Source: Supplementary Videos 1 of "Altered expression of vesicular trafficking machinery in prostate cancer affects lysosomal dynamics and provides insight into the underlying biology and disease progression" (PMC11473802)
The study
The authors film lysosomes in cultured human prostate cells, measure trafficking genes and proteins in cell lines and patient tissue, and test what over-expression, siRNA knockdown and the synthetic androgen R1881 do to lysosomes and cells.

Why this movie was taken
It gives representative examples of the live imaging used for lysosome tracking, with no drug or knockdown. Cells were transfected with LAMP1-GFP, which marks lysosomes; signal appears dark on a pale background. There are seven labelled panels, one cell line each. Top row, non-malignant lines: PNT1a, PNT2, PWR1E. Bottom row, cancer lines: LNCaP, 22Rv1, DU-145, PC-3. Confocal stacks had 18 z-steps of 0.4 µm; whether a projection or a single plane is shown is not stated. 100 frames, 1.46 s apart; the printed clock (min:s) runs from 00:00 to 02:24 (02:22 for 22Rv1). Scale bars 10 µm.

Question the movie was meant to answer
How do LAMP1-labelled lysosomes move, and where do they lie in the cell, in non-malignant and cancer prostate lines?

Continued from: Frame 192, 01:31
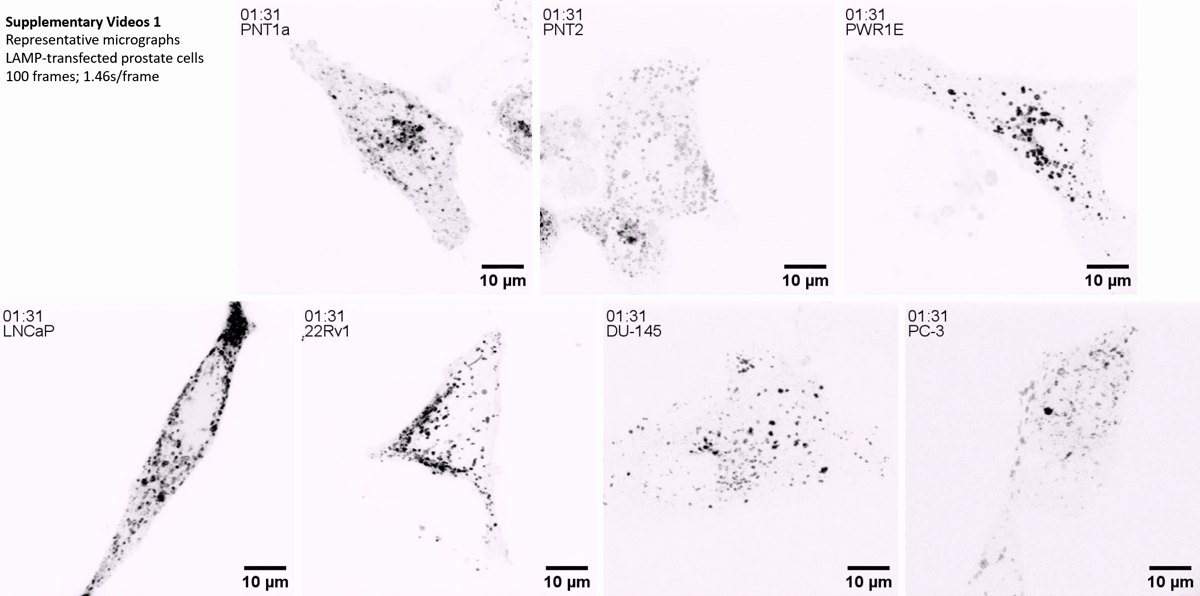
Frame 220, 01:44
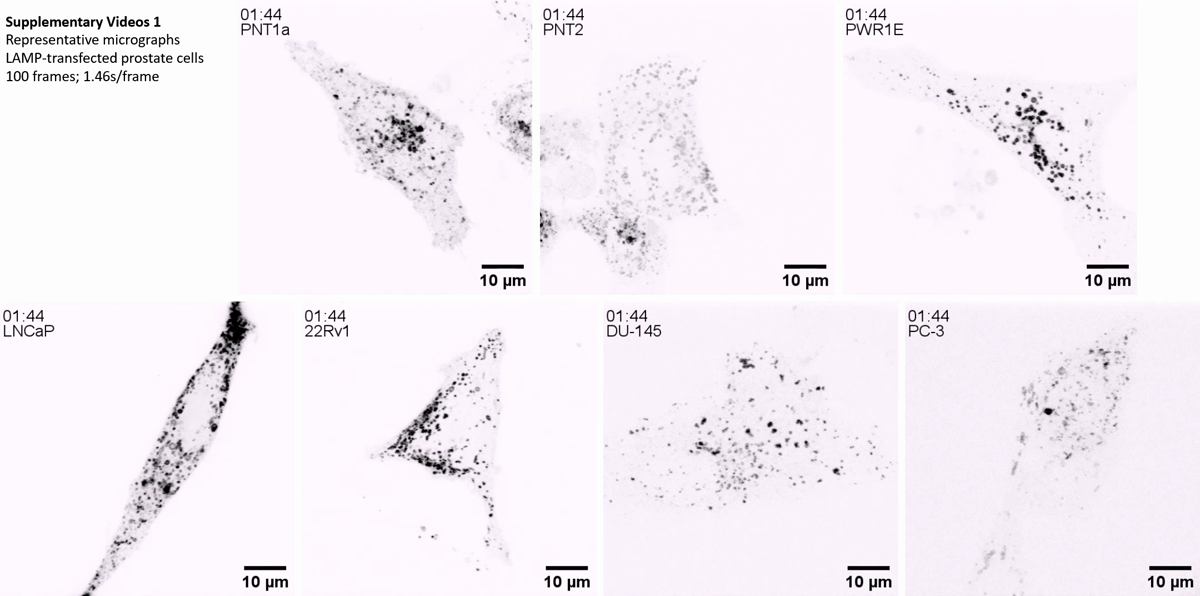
The 22Rv1 thread travels as one piece: it reaches the far end of the margin by about 01:35, roughly 9 µm from where it lay at 01:30, and remains there, 4–5 µm long and changing its bend, to 01:44. A persisting, flexible, moving thread fits a tubular lysosome carried along microtubules, with kinesin likely if their plus ends face the cell's narrow end. Whether it is still attached to a rounder lysosome is not resolved.

DU-145 carries one large lysosome, or a tight cluster, steadily outward along its tapering arm while most neighbours shuffle. It moves about 3 µm farther toward the cell end, at 0.2–0.3 µm/s on average, far below the earlier runs; kinesin working against drag or dynein could explain this. The body also looks smaller by 01:44, through loss of a partner, fission or movement in depth. Across the cell centre, the returning body leaves its group again and moves about 4 µm toward the edge after 01:37, its second such trip.

LNCaP briefly puts out another curved surface thread near its tip from about 01:39. Its dark clumps have paled along with the whole cell's signal, so bleaching explains that better than dispersal. The PNT1a and PWR1E clusters and PC-3's large body hold.

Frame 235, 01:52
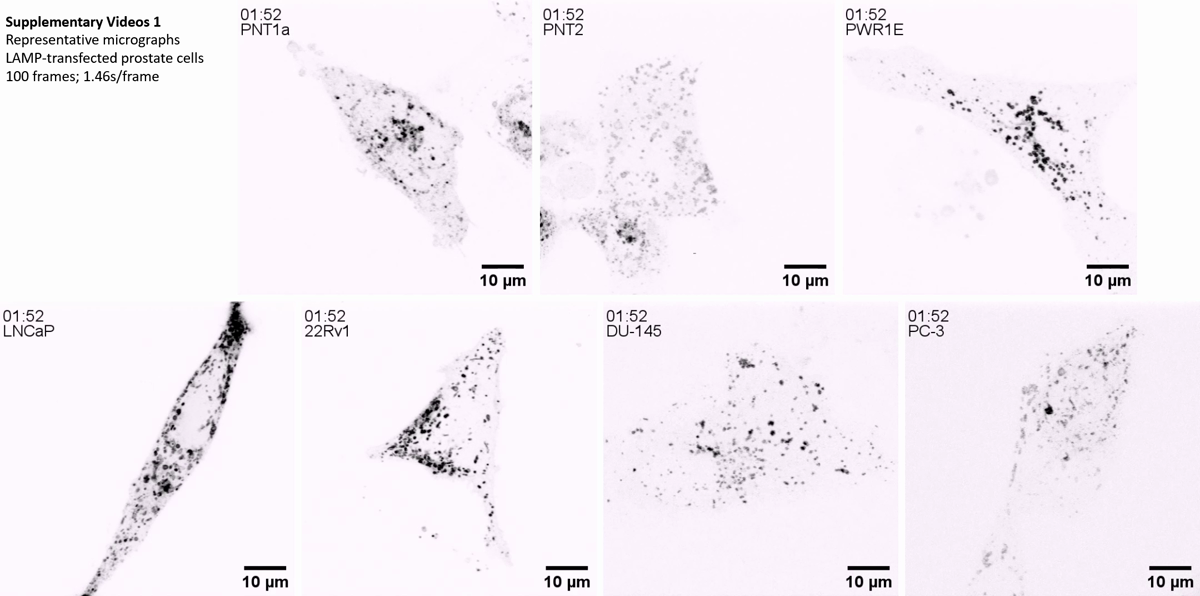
The DU-145 outward carrier keeps its pace: the body in the tapering arm gains almost 2 µm by 01:52, still about 0.2 µm/s, while it stretches along its direction of travel. Stretching with continued movement suggests that its front is pulled while its rear resists, either as two lysosomes moving together or as one body held by a tether or by opposing motors. Other DU-145 groups remain, so one travelling body does not shift the cell's overall spread.

The 22Rv1 thread persists and turns. It bends sharply at about 01:46, then lies as a shallow curve across its former path at 01:48–01:52, a few micrometres back from the far end of the margin. A tubule changing tracks at a microtubule crossing would do this, though no tracks are labelled.

PNT1a's cluster looks sparser at 01:52, but the whole cell dims together and the cluster's spread is unchanged, so bleaching or focus explains it better than dispersal. The cluster still sits beside a paler, lysosome-poor area, probably the nucleus. A juxtanuclear position fits gathering near the microtubule-organising centre, though no marker here shows that centre. PWR1E's cluster, LNCaP's packed tip and PC-3's large body also hold.

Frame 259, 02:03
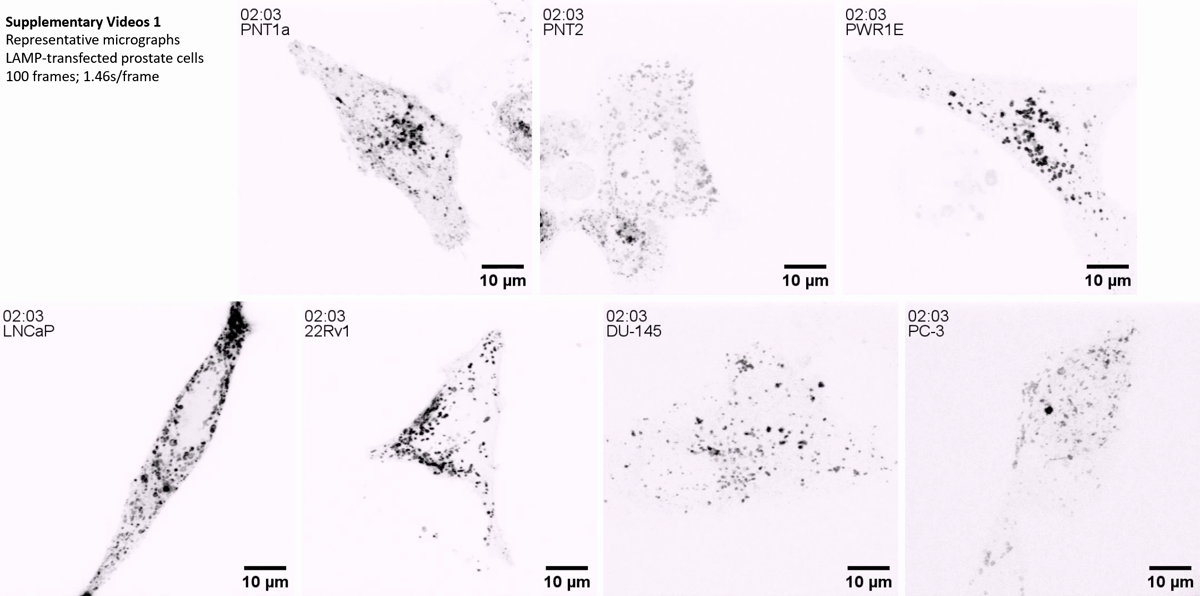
DU-145's outward carrier splits: it is drawn into a rod about 4 µm long by 01:55, and by 01:58 two bodies lie 4–5 µm apart, the leading one farther toward the cell end and the rear one slightly back toward the centre. Ends moving in opposite directions fit paired lysosomes, or one dividing, pulled apart by opposing motors or by one motor against a tether. Both remain visible to 02:03, so loss in depth does not explain the change. The group in the projecting lobe stays compact.

The 22Rv1 thread now travels back. From 01:53 it lies along the margin and moves toward the crowded end, still 3–4 µm long, until it nears the packed lysosomes at about 02:01. Since it could be followed almost scan by scan since about 01:28, it has made an outward and then an inward trip, like the DU-145 body seen to go out and return. Dynein is the likely inward motor.

PNT1a's cluster looks denser again only because the cell's signal recovers; its spread does not change. The smaller PC-3 lysosome draws out a thin process about 4 µm long again by 02:03. PWR1E's cluster, LNCaP's tip and PC-3's large body hold.

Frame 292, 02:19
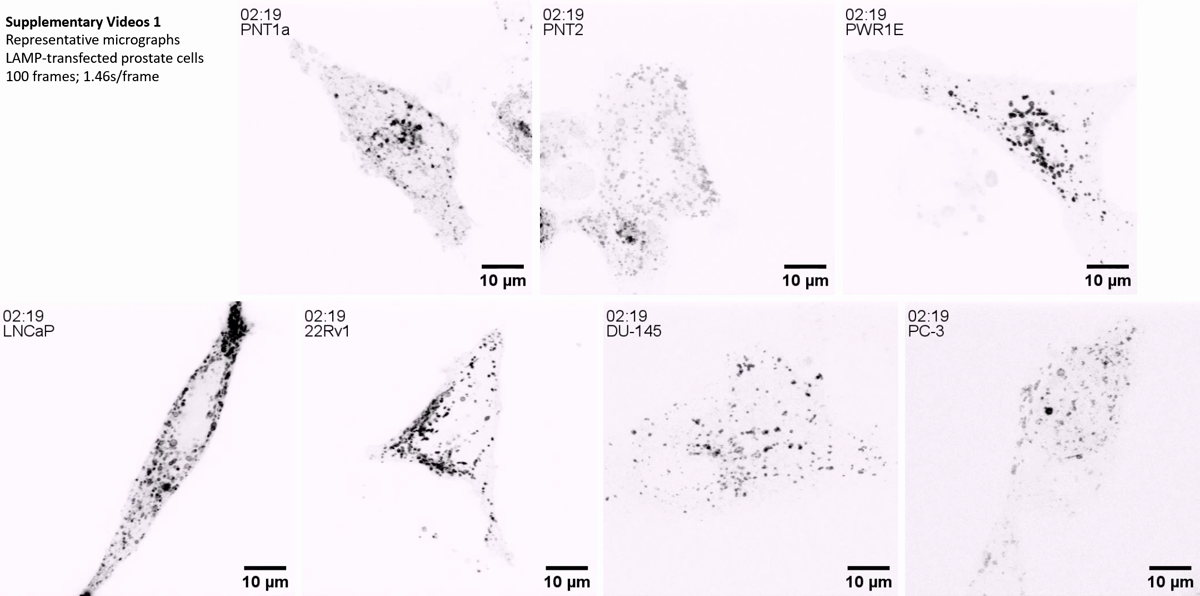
The cells near the end of the recording as they have run through it: lysosomes change neighbours within seconds, while each cell's map holds for over two minutes. In DU-145, two large bodies that had touched near the cell centre part at about 02:05 and then hold some 2.5 µm apart to 02:19, another contact that did not lead to stable fusion. The other large bodies around them persist, and the compact lobe group starts to open near the end of this interval.

The main PNT2 cell, little discussed so far, keeps lysosomes scattered and along one margin, around a sparse area that is probably the nucleus, while its neighbour stays clustered. Inward and outward pulls therefore seem to be set differently even within one line. PNT1a and PWR1E keep their clusters, 22Rv1 its crowded margins, LNCaP its packed tip, and PC-3's large body its place. In 22Rv1 a faint thread rises again from the crowded margin from 02:17.

In other cells, nutrient or pH changes reposition lysosomes (PMC9452499), so this steadiness in unperturbed cells cannot exclude slower drift or establish a cancer-specific pattern.

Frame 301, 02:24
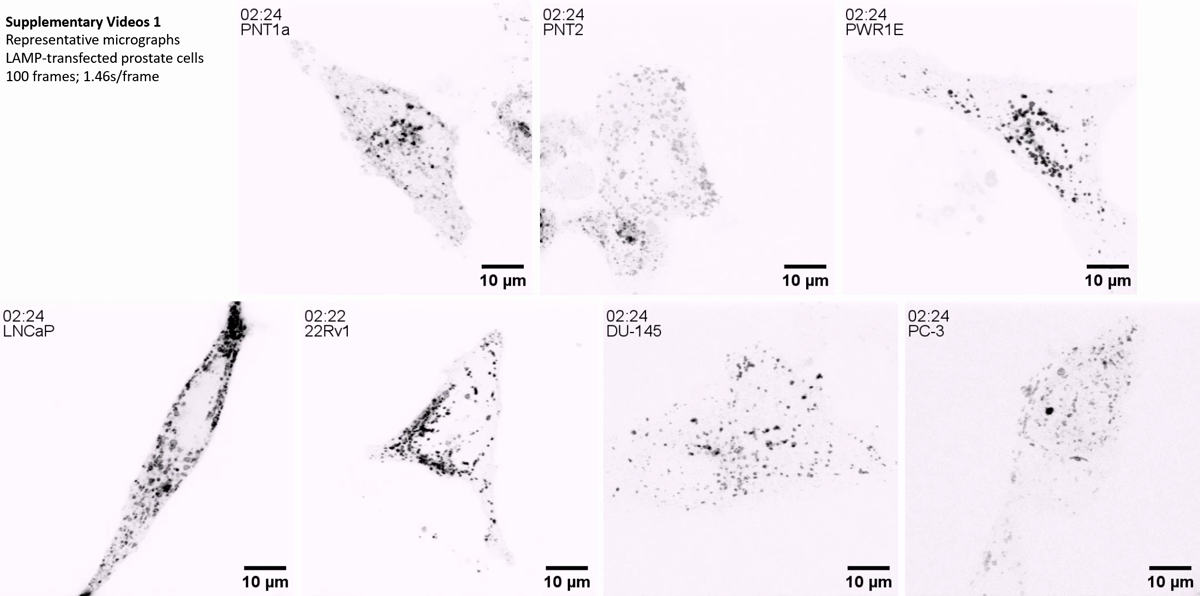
22Rv1 makes another thin LAMP1-labelled thread in the last seconds: visible beside the margin in successive scans since 02:17, a curved thread about 4 µm long lies near the far end at 02:21, and by 02:22 only separate spots remain there. Its repeated appearance along one margin makes tubular lysosomes travelling on shared tracks likely, although these last sightings may be more than one structure. This panel's clock stops at 02:22, so its later stillness is not a biological pause.

LNCaP's packed tip and the lysosomes flanking the probable nucleus stay, and the largest clump in its body persists. Its dark clumps have shrunk gradually over the recording while the whole cell dimmed, which bleaching would produce without any dispersal. In DU-145, the lobe group that held for nearly two minutes opens into looser spots, so even long contacts come apart, while the large bodies near the cell centre regroup over a few micrometres.

PNT1a has lost much of its signal, including most of the surface haze, but its cluster keeps its place, as do PWR1E's cluster and the large PC-3 body: unperturbed cells exchange lysosomes locally while keeping their maps.

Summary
Motors on microtubules set lysosome position: in other cells, dynein pulls inward and kinesins outward, and the two can compete on one lysosome (PMC9452499), while tethers and crowding restrain movement. Here, LAMP1-GFP reports where lysosomal and late-endosomal membrane lies, not which motor acts. From 00:00 to 02:24 each cell kept its overall lysosome map, its spread changing by about 5% or less, while individual lysosomes changed neighbours within seconds. Most jiggled or paused.

Directed runs were clearest in DU-145. A rod ran almost 10 µm inward at 00:00–00:04, a large lysosome about 4 µm at 00:20–00:26, and the largest body 5–6 µm at 01:00–01:04 before unravelling into a string. A pair that had met by 00:29 parted in opposite directions after 00:45. Another body crept outward from about 01:07, kept about 0.2 µm/s to 01:52, stretched and split in two by 01:58. PWR1E moved one lysosome 7 µm at 00:33–00:41. 22Rv1 sent a thread about 5 µm long along one margin and back (01:28–02:01). LNCaP curled in a labelled surface thread at 01:01–01:07. PC-3's largest body moved little more than a micrometre. Every cell dimmed, by about 15–40%, probably bleaching, so paling alone is not dispersal. Local, bidirectional transport continued without net redistribution, consistent with roughly balanced pulls.

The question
The movie answers partly. It shows movement clearly: local shuffling everywhere, with occasional runs of 1–2 µm/s in both directions, in cancer (DU-145) and non-malignant (PWR1E) cells. It also shows position: comparing 00:00, 01:07 and 02:24, PNT1a and PWR1E keep central clusters, and the main PNT2 cell stays scattered. LNCaP packs a tip and the flanks of its probable nucleus, 22Rv1 crowds two margins, DU-145 is dispersed, and PC-3 extends lysosomes into a tail.

It does not establish a difference between non-malignant and cancer lines. Each line has only one or a few cells, cell shapes differ, neighbouring PNT2 cells disagree, and neither nucleus nor microtubules are labelled. Tracking many cells would be needed.

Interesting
22Rv1 forms a thin LAMP1-labelled thread that lasts some 30 seconds and travels out and back (01:28–02:01), with another at 02:17–02:21. Confidence that it is a tubular lysosome is fairly high, since it persists over many scans; its role is unknown. Kinesin-1 drives tubules that reform lysosomes after autophagy (PMC6697732), whereas tubules from damaged lysosomes did not need KIF5B, a form of kinesin-1 (PMC11188082). KIF5B knockdown with lumenal dextran and labelled microtubules would help separate these.

LNCaP keeps lysosomes packed at one tip, where a surface thread curls in by 01:07. The tip could be a reserve for exocytosis or a trap where microtubules end. The packing is certain, but its function is a guess. TIRF imaging of pHluorin-LAMP1, with tubulin and actin labels, could detect fusion and show what holds the pack.

PC-3's large body, about 2 µm across, stays nearly still while a smaller lysosome nearby repeatedly rounds up and draws out a process of up to about 4 µm. Size alone is a weak explanation, since doubling lysosome diameter left motor runs unchanged in monkey kidney cells (PMC3908945). It could be a tethered autolysosome, an enlarged lysosome or a tight cluster. LC3, acidity and cathepsin probes, followed by correlative electron microscopy, would distinguish these.

